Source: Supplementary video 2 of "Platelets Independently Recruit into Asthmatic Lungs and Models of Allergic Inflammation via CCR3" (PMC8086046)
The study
The authors study platelets in lung tissue from people with asthma and in mice (male BALB/c) sensitized through the nose to house dust mite (HDM) extract, which contains the allergen DerP1. Because lungs move too much for stable filming of platelet-sized events, they use intravital microscopy of the exposed cremaster muscle.

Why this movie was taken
It is the allergic condition, paired with a sham-sensitized, saline-challenged control in another video. The mouse received 25 µg HDM on days 0-4 and 7-11, then 100 µg HDM under the skin of the scrotum on day 13. On day 14, anti-mouse CD49b-PE antibody was injected intravenously to label platelets (bright in the greyscale image; other cell types may also carry CD49b), and a postcapillary venule in the muscle was recorded. A low level of bright-field light was also used, so weakly or non-fluorescent blood components can be seen. Single panel, 63x objective, 10 s recording in 212 frames, meant for playback at 8 frames per second (slower than real time). No clock or scale bar is visible in the frames seen.

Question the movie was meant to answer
How do labelled platelets behave inside the venule, relative to the vessel wall and other blood cells, one day after local allergen challenge in a sensitized mouse?

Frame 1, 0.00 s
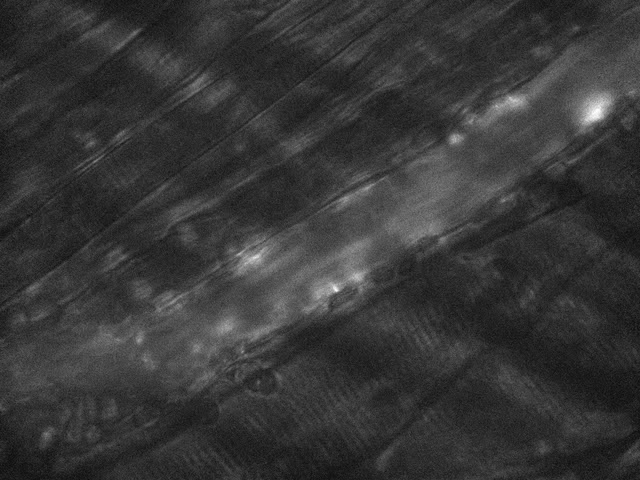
A postcapillary venule runs diagonally between skeletal muscle fibres of the cremaster, whose sarcomere striations show beside it. Its thin endothelial wall encloses flowing red cells, leukocytes and platelets. In a resting venule, endothelium keeps platelets from sticking, and most pass too fast to resolve. In inflamed venules generally, endothelial P-selectin and adhesion molecules capture leukocytes, and platelets can bind the endothelium directly or ride on leukocytes through P-selectin-PSGL-1 contacts. The recording asks which of these behaviours, if any, local allergen provokes in a sensitized mouse a day later.

In this first frame CD49b signal is uneven. Compact bright spots and broader patches lie along both walls, including a large, intense body near one wall, while the mid-lumen carries a diffuse, streaked haze. The haze probably combines fast platelets blurred within the exposure, unbound antibody and transmitted light. The wall-side signals could be attached or slowly moving platelets, small aggregates, or platelets on leukocytes; the largest could also be a CD49b-bearing leukocyte, or out of focus. A round, unlabelled profile just outside the wall may be an emigrated leukocyte or a resident tissue cell. One frame cannot separate adhesion from passage, so persistence at the wall is the test.

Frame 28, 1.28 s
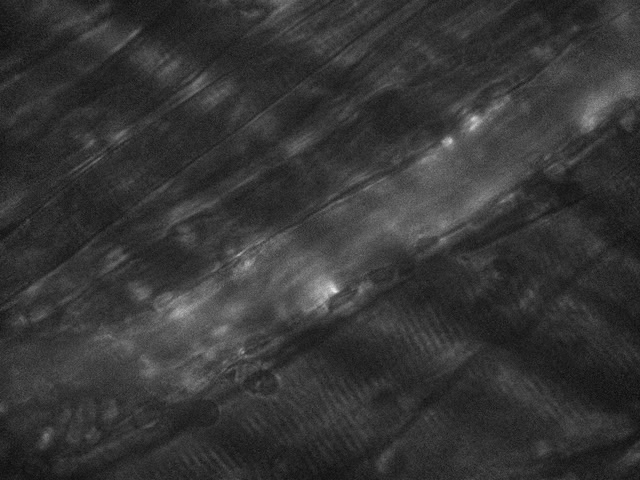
Labelled platelets, or CD49b-bearing aggregates, are interacting with the venule wall on at least two timescales, while the mid-stream keeps flowing too fast to resolve. A small, sharp CD49b point on one wall, next to unlabelled oval cells, holds its place throughout, consistent with firm attachment to endothelium or to an adherent leukocyte. By the end a broader signal appears beside it, perhaps platelets arriving or pausing there.

On the opposite wall, signal persists at one patch but its parts rearrange. A nearby spot creeps a short way along the wall, then a compact spot reappears near its starting place, suggesting slow translocation and replacement. Transient P-selectin-type bonds could explain this, though the receptor is not shown.

The large intense body stretches along the wall and dims without clearly travelling. This fits a loosely held, changing aggregate or drift out of focus better than a rigid, stationary leukocyte. The unlabelled round cell outside the wall does not move.

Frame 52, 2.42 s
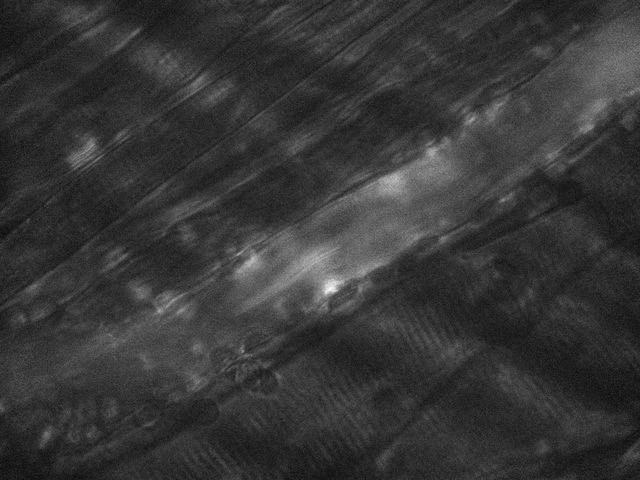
CD49b-positive material keeps returning to one place on the venule wall, suggesting a firmly held anchor with faster exchange around it. The sharp point beside the unlabelled oval cell stays put for the whole interval. Its surrounding signal weakens, a second small point appears next to it, and by the end a larger, brighter body occupies the site. A platelet or small aggregate probably paused there, though a cell passing in front could also brighten it. The oval cell, possibly an adherent leukocyte, also holds its position, so platelets could be bound to it or to endothelium.

On the opposite wall, two compact spots keep nearly the same places for about 1.1 s, dimming mainly at the end, while broader patches come and go along that wall. Arrested platelets or very small aggregates explain this better than translocation, so the earlier creeping there was at most brief. The streaks in mid-lumen show that flow continues. Rounded unlabelled profiles, possibly leukocytes, become clearer inside the wall near the stationary perivascular cell, but their arrival cannot be separated from focus.

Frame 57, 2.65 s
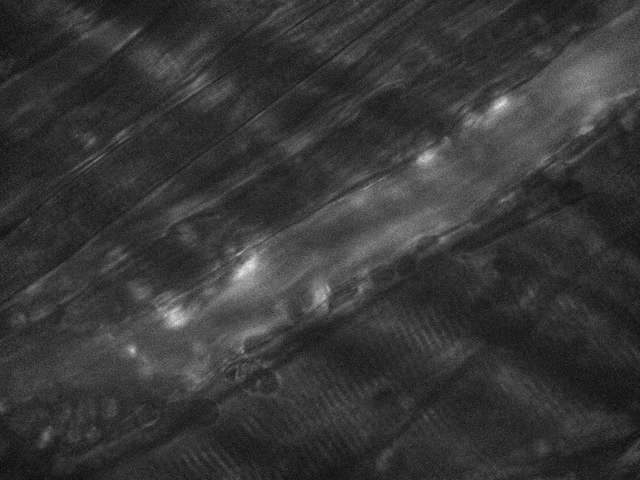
CD49b-bearing material paused beside the stationary oval cell, and its departure dislodged the anchor that had marked this site. The bright body swells and peaks within about 0.1 s, then slides downstream along the wall and appears to divide. A dimmer remnant stays against the oval cell while a diffuse patch continues toward the perivascular round cell. The sharp point that had not moved since the start is gone. The remnant sits about 3 µm farther downstream, at the oval cell's downstream end, although that cell itself has not shifted. The old anchor was probably dragged along and caught again, or it was lost and part of the passing body took its place. A loose aggregate pulled apart by shear would do either, with the remnant held by the oval cell (possibly a leukocyte) or by endothelium.

On the opposite wall, one patch flickers but keeps its place and brightens, and by the end compact spots sit at several other points along that wall. Signal returning to the same place favours preferred contact sites over random passage, though these spots are too brief to prove adhesion. Thin mid-lumen streaks early in the interval show that flow was not blocked.

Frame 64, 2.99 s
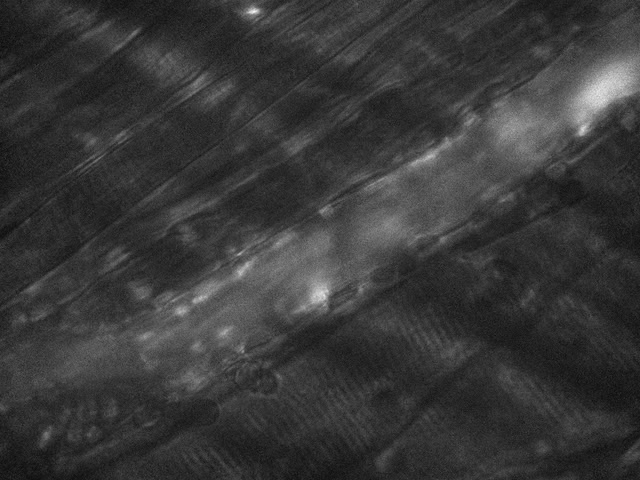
Platelet-bearing material now shows a flow direction and several speeds. Near the end, a large, diffuse CD49b-positive body enters the venule and moves toward the stretch beside the round perivascular cell, with a fainter patch ahead of it. Its size suggests a platelet aggregate or a labelled leukocyte, though defocus enlarges it.

Along the wall opposite the oval cell, one CD49b spot stretches in that same direction and reaches a second, stationary spot, which brightens briefly. The stationary spot then keeps its place while dimming into a thin strip. This restores slow translocation as a plausible reading here, with material passing or briefly joining a held platelet.

The remnant at the oval cell's downstream end stays where it was caught and brightens again, so this site retains some material while shedding the rest. Outside the venule, a small bright spot drifts slowly along the muscle fibres, probably a labelled cell in a capillary.

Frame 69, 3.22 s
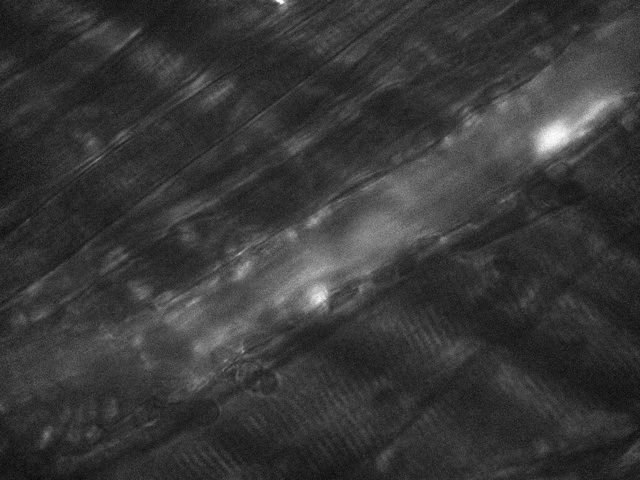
The large CD49b-bearing body is braking along the venule wall, much as a cell does when it begins to roll or is held by short-lived bonds. It moves quickly at first, then shifts only slightly per frame for about 0.1 s before speeding up again, never stopping, while streaks in mid-lumen show faster flow. Slower flow at the wall could account for part of this. As it slows it becomes more compact, probably partly by coming into focus. At the end a thin labelled tail trails upstream along the wall, which could be stretched aggregate, following platelets or a tether. The body is about leukocyte-sized, so a platelet-coated leukocyte, an aggregate or a CD49b-positive leukocyte (basophil or NK cell) all remain possible.

The material beside the oval cell dims, then brightens as a rounded spot, still in place. The thin strip held on the opposite wall contracts to a point and disappears, suggesting release, though fading from focus is possible.

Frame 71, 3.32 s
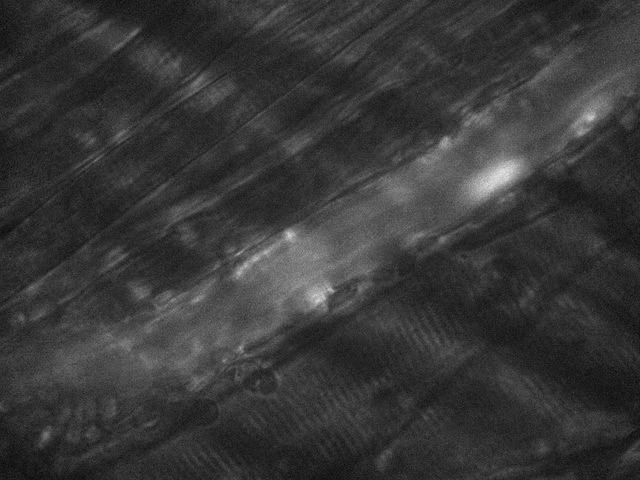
The large CD49b-bearing body escapes its slow phase at the wall and is carried downstream, its second step more than twice as long as its first. Wall bonds giving way would explain the speed-up, as would slipping into faster flow slightly farther from the endothelium. It dims and lengthens along the flow, through shear, motion blur or loss of focus.

Its tail does not follow. The streak resolves into small spots that stay almost in place against the wall while the gap to the body widens, which weakens the tether idea in my last note. The same stretch of wall already carried small labelled signal before the body arrived, so the body may simply have uncovered platelets that were held there, rather than shedding them.

On the opposite wall, across from the oval cell, a compact spot with a beaded strip extending downstream brightens, probably several platelets lined along the endothelium. It lies well downstream of the strip that disappeared in my last note, so that earlier release still stands. The material beside the oval cell dims and loosens in outline but remains there.

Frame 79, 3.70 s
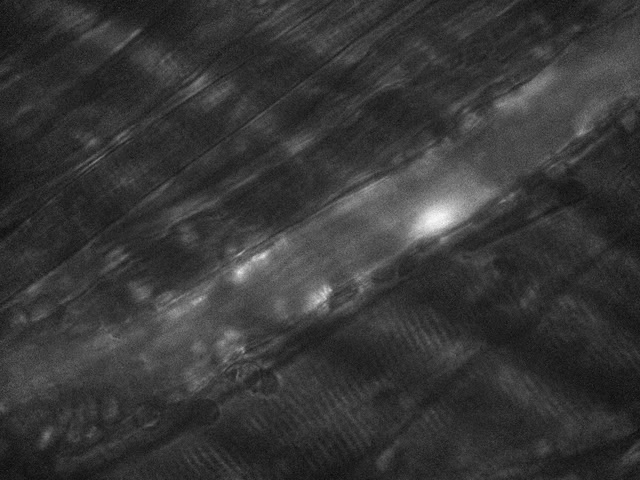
The large CD49b-bearing body is moving in a stop-and-go pattern along the wall, so the escape in my last note was brief. It makes one more long step downstream, slows within about 0.1 s, barely advances for roughly 0.2 s, then slips forward again, brighter and more compact. Meanwhile, a diffuse labelled patch enters and sweeps along the opposite wall many times faster, so flow in the venule had not stalled. Slow near-wall flow alone should not give such uneven steps; short-lived adhesive bonds forming and breaking, as in rolling, fit better. Its identity remains open.

The spots left upstream keep their place through most of the interval before dimming, which supports retention at the wall. On the opposite wall, brightness in the beaded strip shifts from its upstream to its downstream end, through platelets creeping along or exchanging. The material beside the oval cell persists, while labelled spots gather near the perivascular round cell, where contact is too new to call adhesion.

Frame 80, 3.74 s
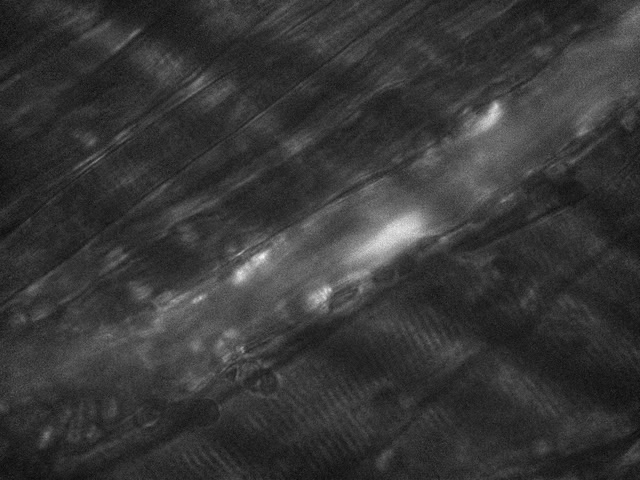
The large CD49b-bearing body lets go again and takes another long step downstream toward the oval cell, as expected if short-lived wall bonds fail together and flow carries it until new ones form. It dims and lengthens along the flow by roughly the distance it moves, so the new shape is probably mostly motion blur rather than shear deformation. Its trailing edge tapers to a faint point at the wall, which could be a last attachment or shed material, but one frame cannot tell.

On the opposite wall, the diffuse labelled patch is replaced downstream by a brighter, compact one. If it is the same material, it travelled nearly as far as the large body in this frame, so flow was still carrying it quickly. Its compact shape against the endothelium could mean that it is only now making contact, or coming into focus; a new arrival is also possible.

The material beside the oval cell and the beaded strip both hold their places and brighten, and the spots near the perivascular cell remain, supporting retention there while other material moves on.

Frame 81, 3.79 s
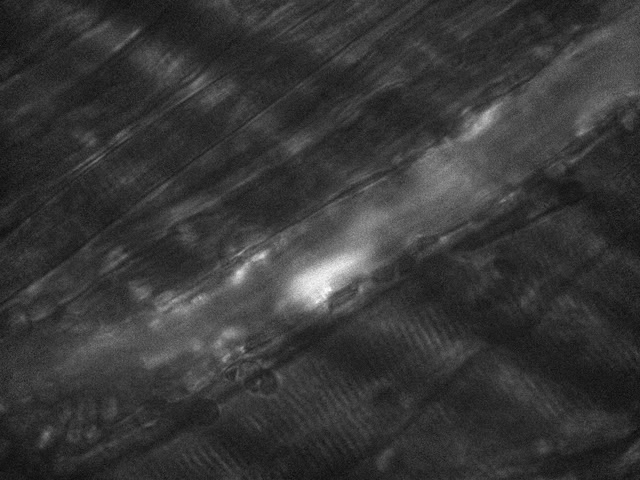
The large CD49b-bearing body has now been carried onto the platelet material held beside the oval cell, which is how a wall-bound cluster could gain platelets or slow a passing cell. The body covers about its own length in one frame, and its signal merges with the held material. A sharp, bright edge against the oval cell, where that material sat, suggests the anchor is still in place. Overlap is not proof of contact: the body could be passing above it, so whether it brakes here or moves on is the test.

No labelled point remains at the wall where the body's trailing edge tapered, which weakens the ideas of a last attachment or shed platelets there. Fainter, diffuse labelled material follows in the lumen, probably new arrivals out of focus.

On the opposite wall, the compact patch dims and moves several times less far than it did in the previous frame. If it is the same material, it has braked abruptly at the wall, as new adhesive bonds would make it do. The beaded strip also thins but stays in place, as do the spots near the perivascular cell.

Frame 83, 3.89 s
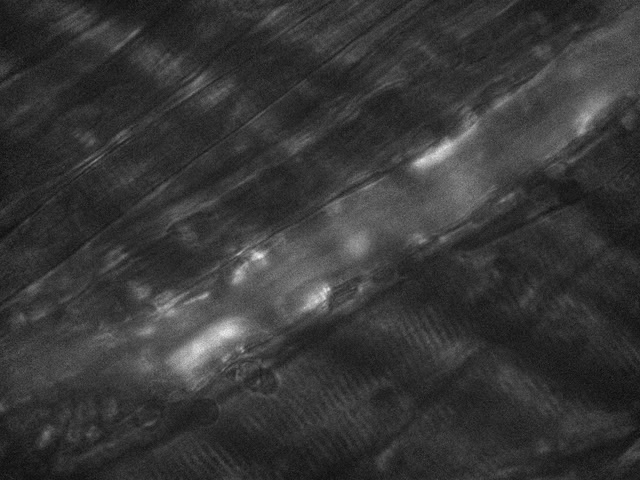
The large CD49b-bearing body does not stick to the material beside the oval cell: it takes two similar long steps and ends near the perivascular round cell. The overlap in my last note therefore did not become lasting capture. The two could have touched briefly or simply overlapped at different depths. The held material stays against the oval cell as a sharp, grainy cluster and extends slightly downstream, perhaps through platelets left by the passing body or through stretching by flow.

On the opposite wall, the compact patch hardly shifts at first, then slides downstream as a bright strip with a thin trailing end. This fits slow travel with a partial release, although stretching and motion blur cannot be separated. A diffuse round signal projected over mid-lumen barely moves, so it is probably near the upper or lower wall, out of focus, rather than in fast central flow.

The beaded strip persists. Near the perivascular cell, small sharp spots remain, but the broader signal is lost or hidden by the body.

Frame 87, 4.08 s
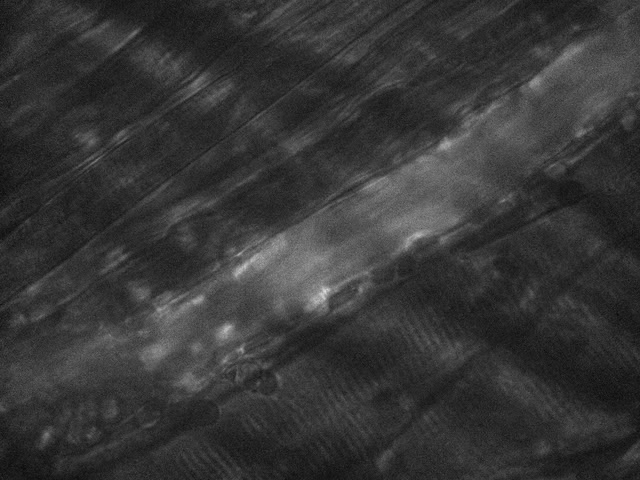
Two moving CD49b-bearing bodies leave their slow phases while smaller material stays at the wall, so platelet contact here remains mostly transient around a few persistent sites. The large body passes the perivascular cell, fades and is gone within about 0.1 s. Compact spots are visible in its wake and stay nearby, one brightening at the end. They may be platelets it shed, but similar spots gathered there earlier, so it may only have hidden them.

On the opposite wall, the patch slides downstream in lengthening steps, as if wall bonds were giving way. It dims and appears to overlap the beaded strip, which straightens against the endothelium but holds on. The diffuse mid-lumen signal stays put for about 0.1 s, then spreads and drifts downstream, consistent with brief retention on an out-of-focus wall.

The cluster at the oval cell remains, unmoved by these departures. Labelled material now lines the cell's luminal edge and a stretch of wall just upstream, beside unlabelled rounded cells, perhaps new platelet contacts.

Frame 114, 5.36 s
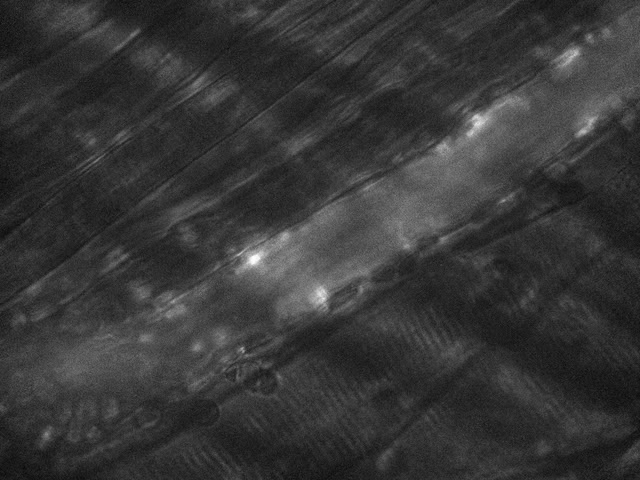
An unlabelled, round cell of leukocyte size rolls slowly along the endothelium toward the oval cell, so platelet contacts here share the wall with at least one moving leukocyte. It can be followed from about 4.3 s, slowing from roughly 20 to 9 µm/s (scaled from an assumed sarcomere length), a small fraction of the large body's free steps. Selectin-mediated rolling would give this steady creep; leukocytes in surgically exposed mouse cremaster venules average about 33 µm/s (PMC3102115). By the end it sits over a small CD49b-positive spot on the wall well upstream of the oval cell. That spot, one of the contacts in my last note, holds its place throughout, and a thin bright rim marks the cell's edge.

The cluster against the oval cell and the beaded strip on the opposite wall are also present throughout, which strengthens the case for firm local adhesion. The strip lengthens, breaks into beads, then ends with one intense point inside it, probably a new platelet or aggregate joining those already held. Downstream of the strip, a bright spot creeps a short way for about 0.4 s before dimming. Far upstream, material on the oval cell's wall shifts only slightly over about 0.6 s, consistent with slow translocation.

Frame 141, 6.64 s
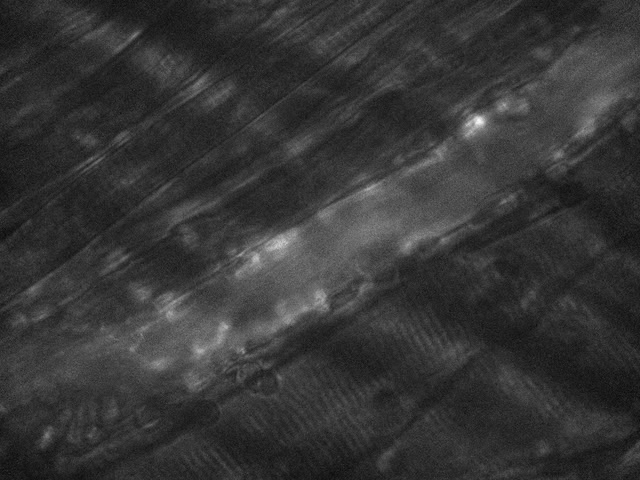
The unlabelled rolling cell pauses at the CD49b-positive spot upstream of the oval cell, then moves on along the wall, which brings platelets and a probable leukocyte into close range. It barely advances for about 0.4 s, then resumes at roughly 15 µm/s. At 5.92 s, labelled material curves over its luminal, upstream side. Platelets could be sliding over or sticking to its surface, or flow could merely be diverted around it. The spot dims as the cell leaves and then brightens again, so some label stays bound to the wall.

The cluster against the oval cell holds through another 1.3 s, and a second CD49b-positive patch recurs just downstream of it. On the opposite wall, the intense point stretches and weakens within about 0.4 s, leaving the beaded strip. This weakens my suggestion that a new platelet had joined the strip; it was more likely a brief stop or better focus. Far upstream on that wall, signal recurs at one patch and is held as an intense spot from about 6.0 s, a possible third retention site.

Near the perivascular cell, labelled spots form an irregular chain over the last 0.4 s, with a dark rounded profile beneath it. They could be a loose aggregate or platelets on an unlabelled leukocyte.

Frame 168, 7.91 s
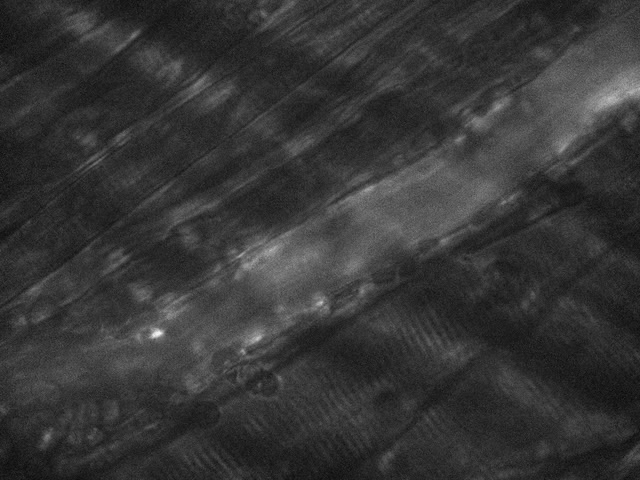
The unlabelled rolling cell crosses the oval cell and reaches the anchored platelet cluster, which holds, making it the firmest contact here. Its round outline, about 7-8 µm across, is clearest at about 7 s, when CD49b-positive material arcs over its upstream shoulder. At 7.4-7.5 s the outline surrounds the cluster, which is brighter, and soon after 7.6 s it can no longer be followed. Platelets may have transferred between cell and wall, but overlap in projection would look the same. The rolling also shows that the stationary oval cell is not blocking this wall.

The chain near the perivascular cell compacts into bright bodies, slides downstream in steps and is gone by about 7.3 s, more like a loose, slow-moving aggregate than platelets on a fixed leukocyte.

The intense spot far upstream on the opposite wall keeps its place until about 7.2 s, more than 1 s after it settled, then creeps downstream faster and faster and fades. It was a long pause ending in release, so my third retention site was not stable. The beaded strip flickers and becomes diffuse, so some of its platelets may have left. Downstream of it, spots gather from about 7.2 s and end as one intense point slightly farther downstream, consistent with slow translocation.

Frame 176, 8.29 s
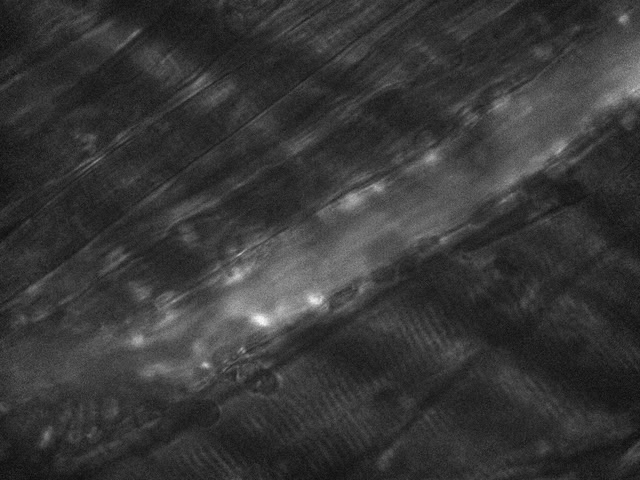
The cluster anchored against the oval cell keeps its place and brightens while neighbouring material moves on, which answers the dimming in my last note: it was not the start of release. A diffuse CD49b-positive patch lies just downstream of it by about 8.15 s, stretches along the wall, then resolves as a compact, intense body clearly separated downstream. It may be an aggregate slowed beside the anchor or platelets shed from it; better focus would also sharpen the signal.

Near the perivascular cell, the earlier patch fades, leaving two small spots just downstream. A sharp one at the wall barely shifts for about 0.2 s, suggesting brief retention of a platelet or very small aggregate. The other, softer and projected over the lumen, has occupied the same place since the start of the recording. It could be a platelet held on the venule's upper or lower wall, or a fixed structure outside it, so it says little about turnover.

On the opposite wall, the intense point dims and is gone by 8.06 s, so it was only pausing. Several labelled spots collect upstream of the beaded strip from about 8.1 s, probably new wall contacts, still too recent to call firm adhesion.

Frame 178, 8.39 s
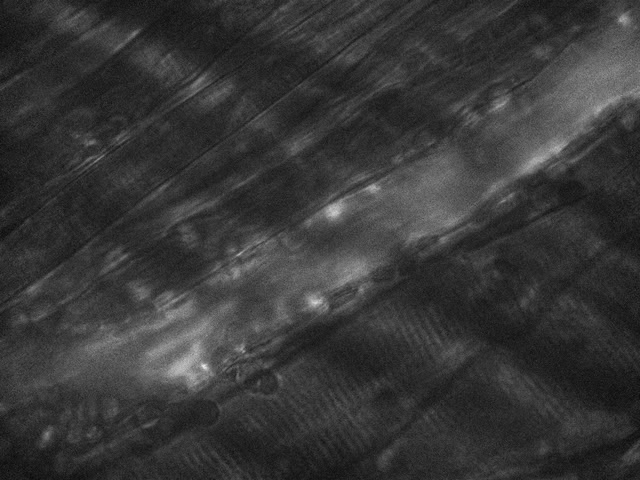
The CD49b-positive body just downstream of the anchored cluster lets go within one frame and is swept toward the perivascular cell, so its stop there was only a pause. It draws out along the flow, then becomes a broad, streaked patch around the small sharp spot retained there. Shear may be loosening an aggregate, but motion blur and defocus would also spread its signal. The sharp spot keeps its place as this material reaches it, now for about 0.3 s, which supports a real attachment. The cluster at the oval cell also stays, slightly dimmer, while a new diffuse patch appears along that cell's luminal side.

On the opposite wall, one of the recently gathered spots creeps downstream in short steps, several times slower than the released body, as in slow translocation on short-lived bonds. Its neighbour barely shifts, while a third, farther upstream, fades. The beaded strip dims to faint specks, perhaps losing platelets.

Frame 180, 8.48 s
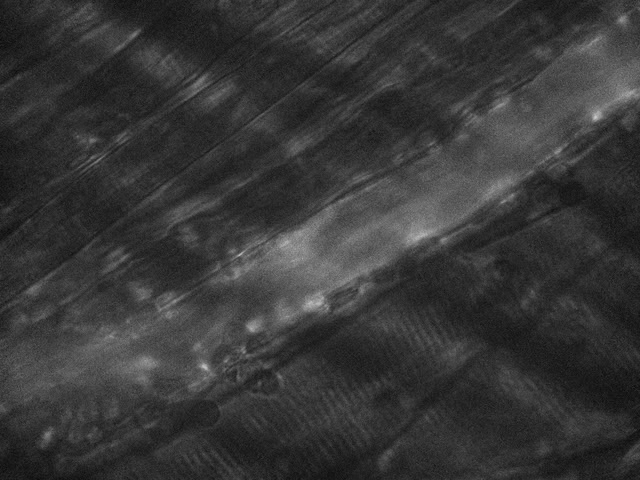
The small CD49b-positive spot near the perivascular cell is holding while the material swept onto it moves on, which strengthens the case for local attachment. The broad patch disperses within one frame, but the spot stays in place and sharp, now for about 0.4 s. A fainter point beside it also barely shifts.

Just upstream, a weak spot appears between this site and the oval cell, then brightens and enlarges almost in place. It may be platelets or a small aggregate pausing there, perhaps shed from the anchored cluster, although better focus would also enlarge it. The cluster itself stays against the oval cell and spreads slightly downstream, while the diffuse patch beside it fades.

On the opposite wall, the creeping spot makes one more short step, then it and its neighbour are lost as a diffuse labelled patch appears downstream. Broken wall bonds could release both, but a focus change remains possible. Far upstream on the oval cell's wall, a new compact spot holds across two frames, too briefly to call adhesion.

